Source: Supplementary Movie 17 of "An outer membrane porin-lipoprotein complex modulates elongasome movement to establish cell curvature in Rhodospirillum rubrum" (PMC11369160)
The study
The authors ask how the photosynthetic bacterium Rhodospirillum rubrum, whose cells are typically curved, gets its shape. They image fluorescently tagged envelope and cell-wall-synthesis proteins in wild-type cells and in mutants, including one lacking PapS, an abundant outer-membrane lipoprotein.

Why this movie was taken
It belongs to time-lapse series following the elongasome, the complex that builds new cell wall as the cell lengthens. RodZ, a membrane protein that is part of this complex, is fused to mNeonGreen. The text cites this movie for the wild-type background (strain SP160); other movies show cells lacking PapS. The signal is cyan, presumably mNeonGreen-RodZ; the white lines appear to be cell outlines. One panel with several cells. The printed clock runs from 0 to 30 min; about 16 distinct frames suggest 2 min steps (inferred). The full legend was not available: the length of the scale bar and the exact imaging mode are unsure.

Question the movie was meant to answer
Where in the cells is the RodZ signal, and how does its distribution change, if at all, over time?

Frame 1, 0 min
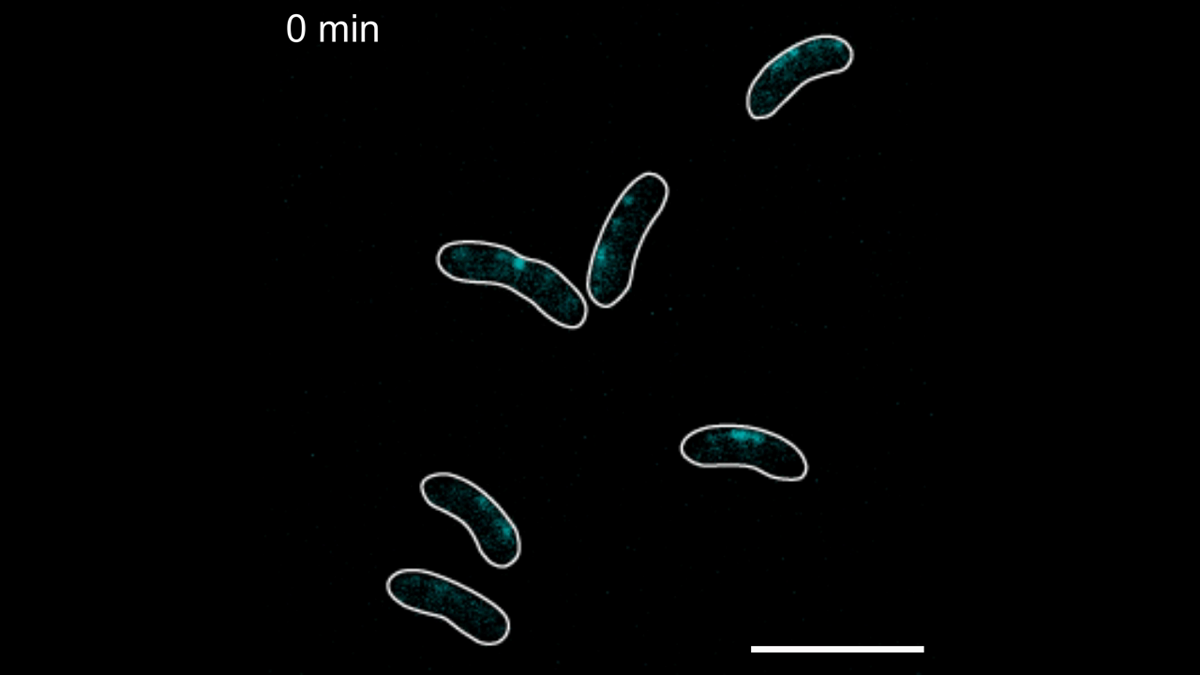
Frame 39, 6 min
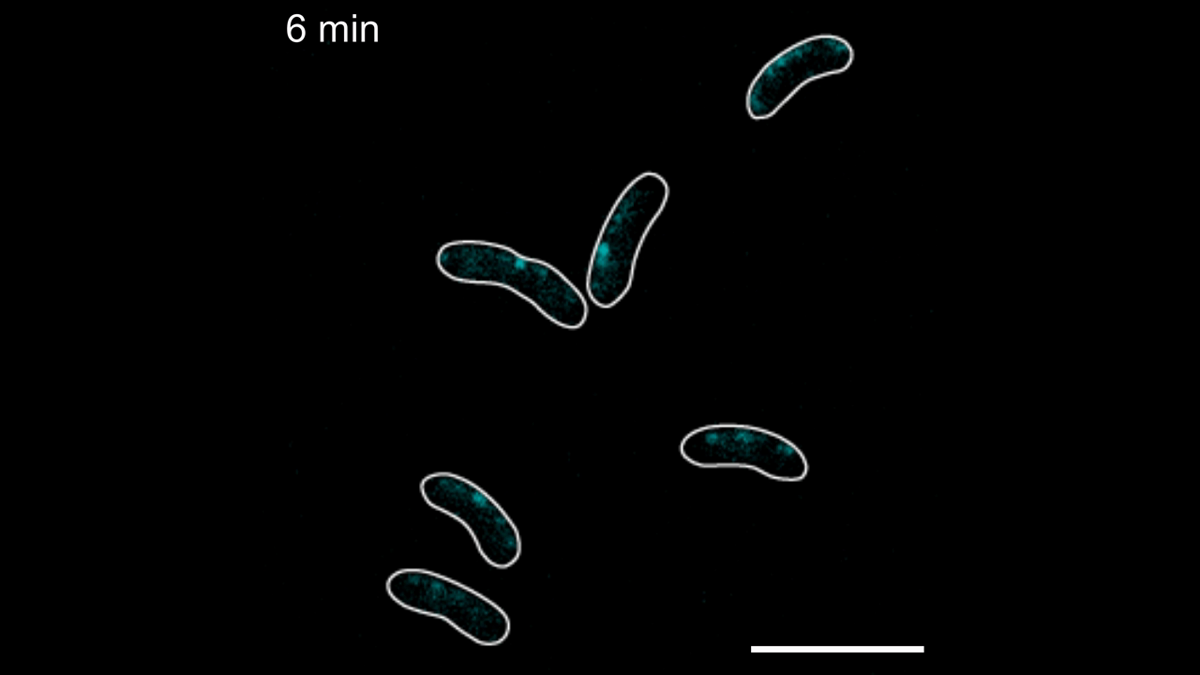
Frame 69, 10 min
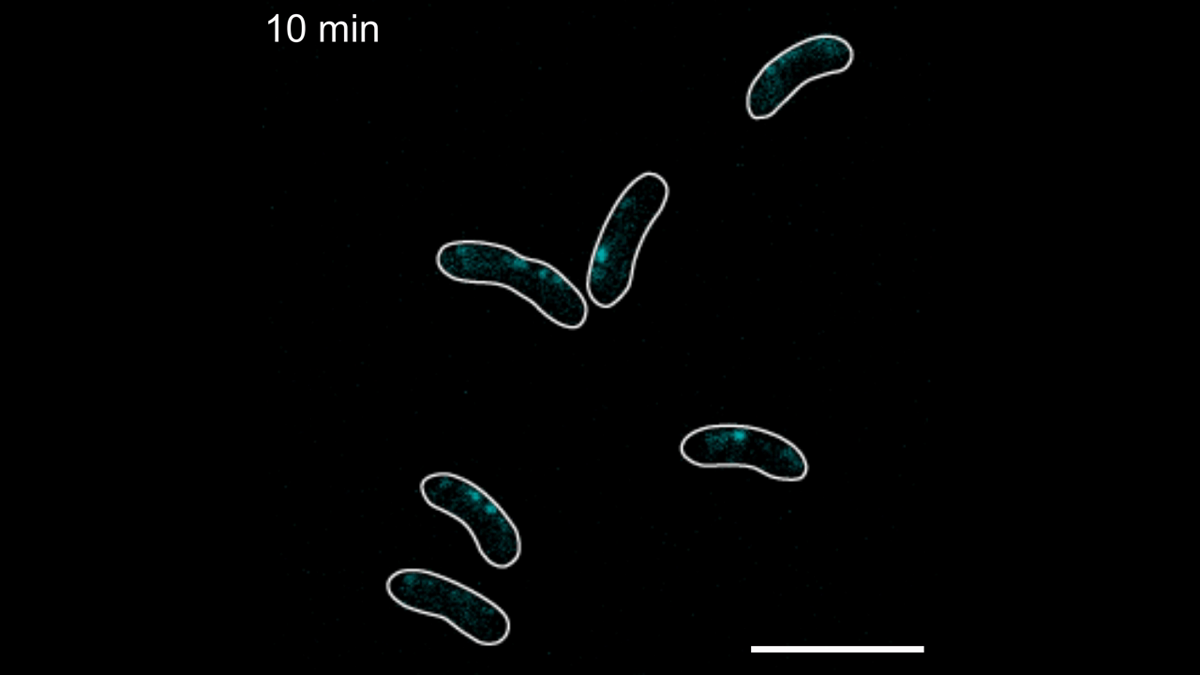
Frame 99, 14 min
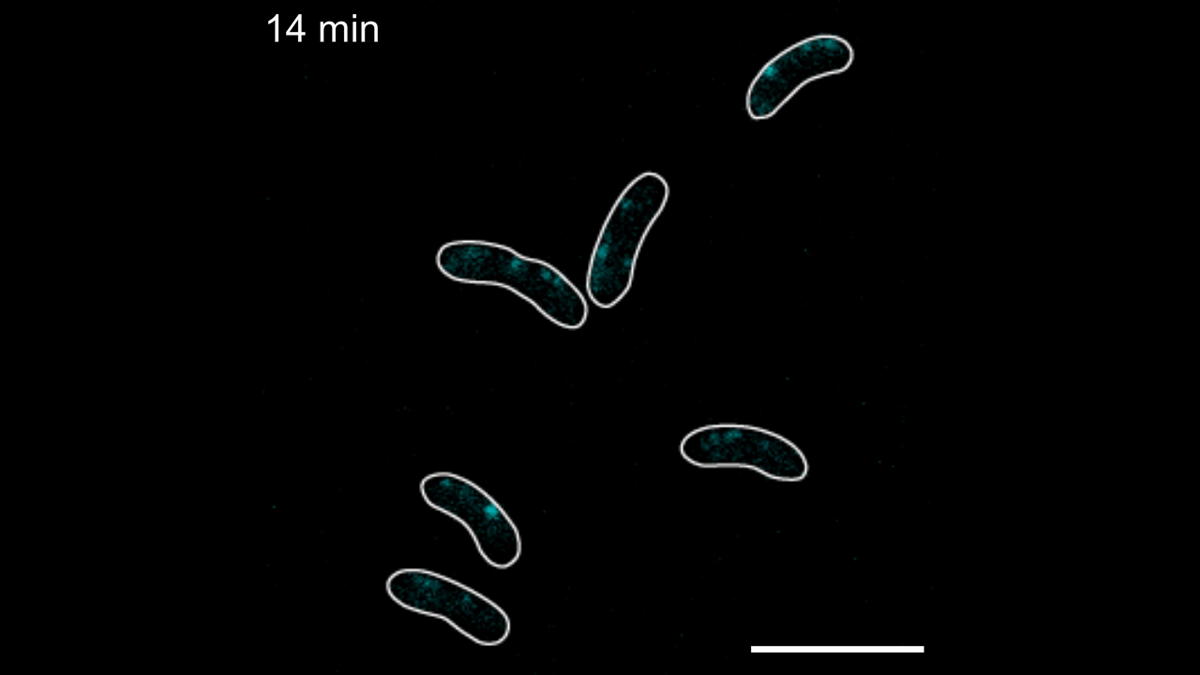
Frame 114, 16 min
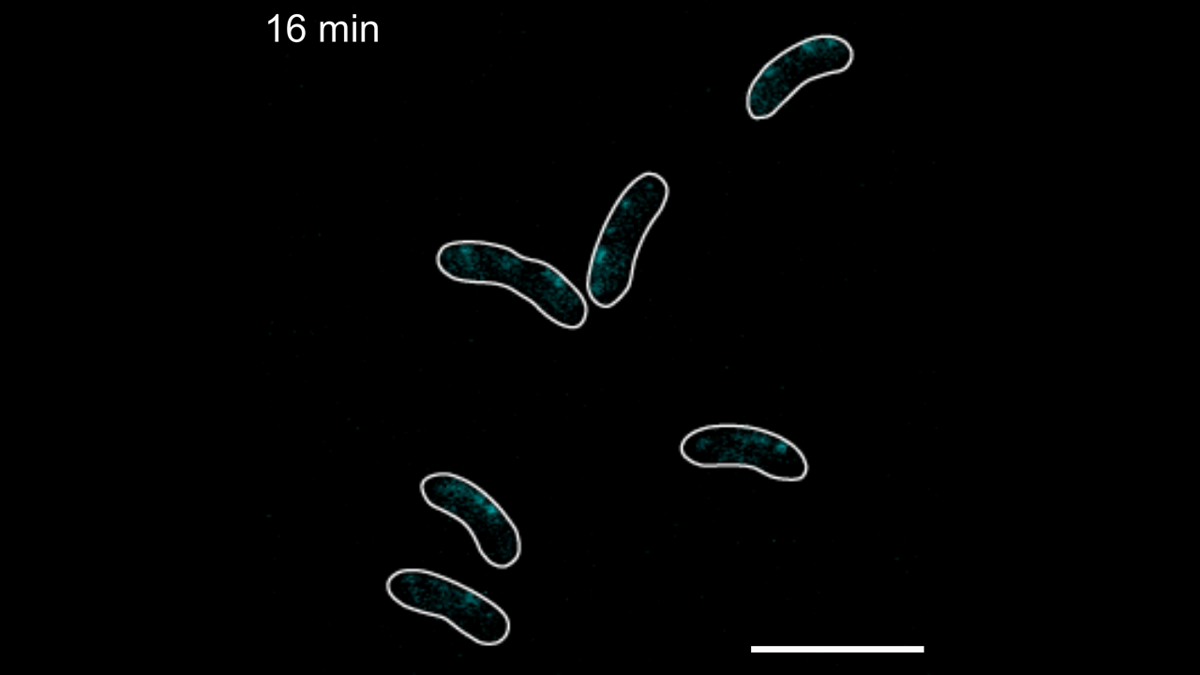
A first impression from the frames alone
RodZ keeps its convex preference although the clusters that carry it turn over. At 0 min RodZ lies mainly on the outer curve in most cells. At 30 min it still does, although many clusters have split, faded or re-formed in between (for example the mid-arc cell at 6, 10, 18, 24 and 28 min). Earlier measurements in the notes put the convex half at about 2.3 to 5.4 times the concave half, with the along-flank pattern mostly lost by about 12 min. So flank choice and position along the flank appear to be set on different time scales. In bent E. coli, MreB tends to gather on the inner side (PMC7089770), so a cue other than the circling response may act here. A convex-linked envelope factor that captures or stabilises elongasomes is an inference.

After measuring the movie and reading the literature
Wall-building protein stays on cell's outer curve
In all six curved Rhodospirillum cells of this movie the wall-synthesis protein RodZ stays mainly on the outer curve in every image for 30 minutes, while its pattern along that curve is largely lost in four of them; the paper already reports the lasting outer-curve preference and ties it to the lipoprotein PapS.

Rhodospirillum rubrum is curved, so its outer wall must be tended differently from its inner wall. RodZ marks the wall-elongation complex. The first reader saw that RodZ keeps to the outer curve although individual clusters come and go.

The tests that would prove a cause could not be run: no straightened wild-type cells, no long movie with PapS and RodZ together, no flank-resolved binding rates.

What is seen is a lasting side. In 6 of 6 cells and 96 of 96 cell-frames the convex half is brighter, with no downward trend. Every convex side happens to face upwards, so displaced outlines were a danger; cell ends imply a shift near zero and correcting for it changes nothing. The size of the ratio is unreliable: many pixels are clipped to black, and a hypothetical background brings it down to 1.2-1.4, nearer Fig. 8g.

Turnover is seen less uniformly. The pattern along the convex flank correlates at 0.59 after 2 min and 0.08 after 24, against 0.02 between cells. Four cells lose it; cells 2 and 4 keep it. If profiles may shift or stretch, the late loss nears the resolution of the test, so sliding and exchange are not separable.

The control is supportive but imperfect. As drawn, 7 of 8 mutant cells lacking PapS switch side, overall ratio 1.03. Movie 19, however, appears misregistered by about 6 pixels; full correction, which may be too much, leaves 5 of 8 mutant cells one-sided. One mutant cell is one-sided whatever the correction. Mutant cells are also straight, so curvature and PapS are confounded. The paper's own population data (511 and 670 cells) are the stronger evidence. The tagged strain is less curved than its parent.

The convex-linked envelope factor inferred by the first reader is what the source paper names. It reports outer-curve enrichment, its loss without PapS, persistence in this very movie, lower mobility at the outer curve, and PapS that does not recover within 15 min of bleaching. A lasting side with changing addresses fits a static ribbon that cages mobile complexes. Capture itself is untested here, and the authors found no elongasome partner of PapS. The contrast with bent E. coli is correctly cited but concerns a weak effect.

A possible lead, longer axial memory in the mutant, did not reach significance (p = 0.11-0.26). What remains is a small unplotted measurement on six cells.

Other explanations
1. Curvature alone sets the side: about 15%. For: wild type curved, mutant straight, not separable here. Against: the known passive response in bent E. coli is a small enrichment of MreB on the INNER side, though in another species and protein.
2. Misregistration or display clipping produces the whole wild-type bias: about 3%. Against: measured shift near zero, bias survives correction and 4 px, and Fig. 8 agrees in 511 cells. Clipping does inflate the ratio.
3. The time-scale contrast is partly trivial, since a coarse two-state average outlasts a fine pattern: about 40% as a contributor. For: a coarse half-length index kept its t0 sign in 16/16 frames in cell 2 and 75-81% in three more, though only 12% and 31% in cells 1 and 5. Against: as drawn, mutant cells lose side but keep axial pattern; this counter-evidence weakens if Movie 19 is shifted.
4. Axial decay comes from bleaching, focus or growth: about 15%. For: signal falls by about a third; the shift/stretch test leaves little contrast. Against: late lag-2 correlation 0.56; roughly 7% growth in 30 min from a 4.6 h doubling time (inference).
5. Behaviour altered by the tag: cannot be excluded, since the fusion lowers curvature.

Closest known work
PMC11369160 (source, opened): nearest; same strain, movie, bias and PapS explanation. Left over: only the minute-scale numbers for axial decay (6 cells) beside the constant side.
PMC7089770 (opened, passages): E. coli; small bending-linked MreB enrichment on the inner side, explained by persistent rotation; most curvature correlation comes from poles. Opposite side. First reader's citation correct, effect weak.
PMC7012605 (opened, passages): H. pylori; wall synthesis raised at both curvature extremes, CcmA at positive and MreB at negative Gaussian curvature. A protein marks the outer side, but MreB favours the other.
PMC8938487 (abstract only): Bd1075 wall enzyme on the convex face of Bdellovibrio; not elongasome capture.
PMC5876373, PMC6052060 (abstracts only): RodZ changes MreB curvature preference in E. coli.

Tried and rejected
Registration shift as the cause in the main movie: rejected (96/96 after correction). Registration in Movie 19: NOT cleared; full 6 px correction makes 5 of 8 mutant cells one-sided, half correction 1 of 8. Bright clusters as sole carriers of the bias: rejected. Photon noise as main cause of axial decay: mostly rejected. Sliding or growth: not excluded. Fold values as biology: rejected. Repeated frames or saturation: none beyond the hold of each time point. Longer axial memory in the mutant as a finding: rejected as unproven (p = 0.11-0.26).

